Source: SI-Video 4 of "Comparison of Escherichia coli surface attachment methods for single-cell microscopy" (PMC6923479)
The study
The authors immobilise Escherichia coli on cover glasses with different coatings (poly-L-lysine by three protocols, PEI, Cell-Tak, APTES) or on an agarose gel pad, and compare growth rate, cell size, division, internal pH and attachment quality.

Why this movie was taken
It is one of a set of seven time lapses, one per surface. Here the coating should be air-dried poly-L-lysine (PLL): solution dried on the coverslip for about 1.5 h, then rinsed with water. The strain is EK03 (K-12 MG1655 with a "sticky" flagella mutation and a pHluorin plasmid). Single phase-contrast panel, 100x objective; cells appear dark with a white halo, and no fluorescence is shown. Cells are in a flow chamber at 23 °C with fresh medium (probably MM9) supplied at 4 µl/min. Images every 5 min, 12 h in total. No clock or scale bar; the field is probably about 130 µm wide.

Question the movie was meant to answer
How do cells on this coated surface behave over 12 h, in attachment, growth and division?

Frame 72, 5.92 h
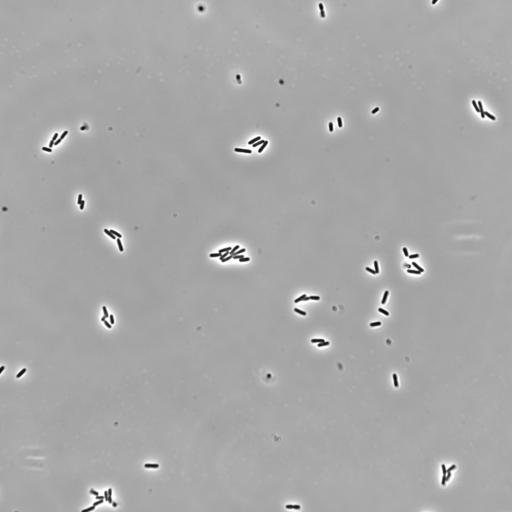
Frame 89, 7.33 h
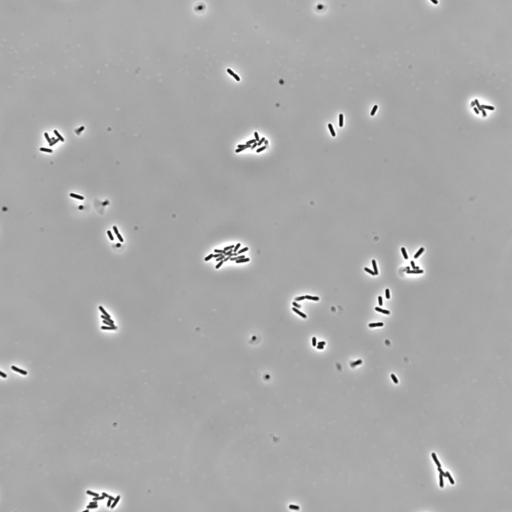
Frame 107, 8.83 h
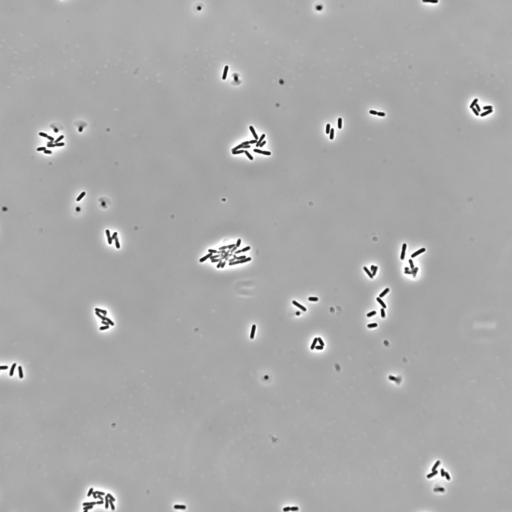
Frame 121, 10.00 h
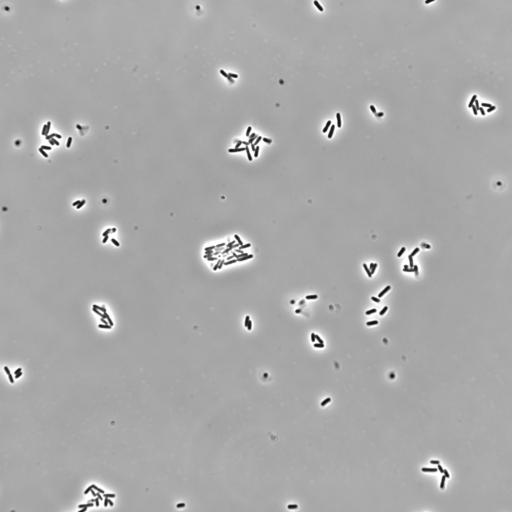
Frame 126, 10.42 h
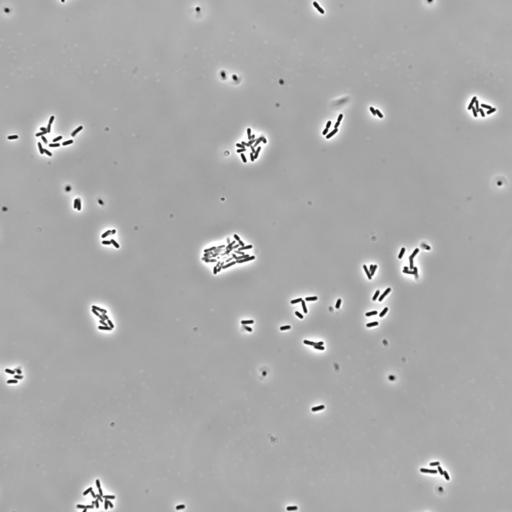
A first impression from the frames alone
Some sites hold exactly one cell for many hours, like a natural baby machine. Seen: below centre one spot-like, upright cell occupies the same site from 5.42 to 12.00 h, lying flat briefly near 6.83 and 11.25 h as a rod of ordinary or short length. At lower right one rod lengthens, shortens, stands up and lies down again over about 7 h. Neither site builds a colony. Established: in the baby-machine method, surface-bound E. coli keep one daughter and release the other as a synchronised newborn. Inference: these cells probably grow and shed the free-pole daughter each generation, so an upright cell may be a cycling mother. Arrest, or replacement of the occupant, is also possible. This extends the notes' point about loss at birth to several generations at one site.

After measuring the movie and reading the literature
One-cell sites shed a daughter at division
Some bacteria stay alone at one spot on the glass for hours because at division one daughter stays and the other disappears, presumably swept off, and the end-on "dots" seen at some of these spots are mostly short cells early in their cycle.

First, what went against the idea. Shedding is not what happens at every one-cell site or at every division. The cell beside the upper-left cluster sheds one daughter and then lengthens for 84 frames without dividing. A site at (380,108) sheds twice and then keeps both daughters. The reader's main example, below centre, shows a single division. Across the movie the detector scored 13 divisions with one daughter left and 16 with both.

The core observation nevertheless stands. Of eight selected one-cell sites viewed frame by frame, four clearly lost exactly one daughter at two or more successive divisions, one probably did, two did so once and one did not. The bottom-edge cell is cleanest: it lengthens, constricts, and in the next frame is half as long, with its right end moved by 1 px or less, at frames 74/75, 107/108 and 142/143. Replacement is unlikely, since only 17 isolated arrivals were detected in the whole field and survivors are always about half-length. Drift is under 0.1 px.

The best explanation is that a cell is held near one end and the other daughter is carried off. The loss is seen; removal by flow and the nature of the hold are inferred. On the gel pad nearly all founders made clusters instead and no loss was scored, although that control changes confinement as well as flow and had one scorable division. Checked chains recur on APTES and rinsed PLL; none were flagged in MOESM4 or MOESM6.

The reader suggested that an upright cell may be a cycling mother. I tested posture against cycle stage. In the four complete cycles with upright spots, spots were commoner in the first half every time; five other complete cycles had none. The measure is partly circular, because a longer tilted cell looks longer. Cell height was not measured.

Ageing of the retained cell is not shown: isolated cells across the field slow down as well. The slow cell lies within the spread plotted for PEI.

The paper states that a daughter often detaches because of flow; its four figures and the supplement show nothing about lasting one-cell sites. Helmstetter's baby machine is the nearest known result, and old-pole adhesion a likely mechanism. What is left as new is a direct single-site view, of modest interest, with the caution that such movies undercount births. The file is probably the PEI movie, by elimination.

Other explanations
1. Occupant replaced. About 0.03 per event: only 17 isolated arrivals were detected in about 140 frames in the whole field, survivors are half-length and do not jump. Not formally excluded in a 5-min gap at A.
2. Growth arrest. Rejected for A before 87, B, C and the top-edge sites. D grows, slowly. A after 87: slow, or one unseen division; cannot tell.
3. Focus or drift artefact. Rejected: dust fixed to <0.1 px, flat neighbours sharp.
4. Tilt without division. Rejected for C and (380,108), flat before and after; likely for B at 80-82, just after birth.
5. Held pole is always the old pole. Follows by geometry for C after its first division; untraced elsewhere.

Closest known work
Nearest: PMC4373376 (opened, keyword passages; Helmstetter 2015). Membrane-bound E. coli shed newborns from the unattached part over about three generations. Same principle, measured in bulk effluent. Left as new: direct view of single sites on coated glass, and posture following cycle stage.
PMC5856753 (opened, keyword passages; 2018): E. coli adhere more strongly at the old pole; one daughter was removed by laser at successive divisions. Here the daughter leaves by itself. Likely mechanism, untested here.
PMC11263347 (opened, opening plus passages; 2024): E. coli under flow, dividers attached asymmetrically, non-dividers held at both ends. Slow D pivots freely, so differs.
PMC6923479 (source, opened): one sentence on daughter detachment.
PMC6792439, PMC11578582 (abstracts only): slower growth in old-pole lineages.

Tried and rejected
Mother ageing: C slows over three generations (4.9, 4.5, 3.6e-3 per min) and B too (6.0, 3.6, 2.7e-3), but isolated cells of the whole field slow from a median of 5.2 to 3.1-3.7e-3. B's last value is a little below that field median, from one cell only. Upright means slow: contradicted by (316,8), which divided again after 25 frames. D as a special slow type: its 1.6e-3 per min is about half the field median, yet inside the spread the paper plots for PEI (Fig 1B; SI Fig 3). Ranking surfaces by detector counts (one/both/none stay: APTES 30/31/30, MOESM4 11/9/0, MOESM6 7/19/5, MOESM3 19/24/10, gel 0/1/0): not used, as the detector is strict, only partly checked by eye, and missed two of three C divisions. First scripts failed and were rerun.

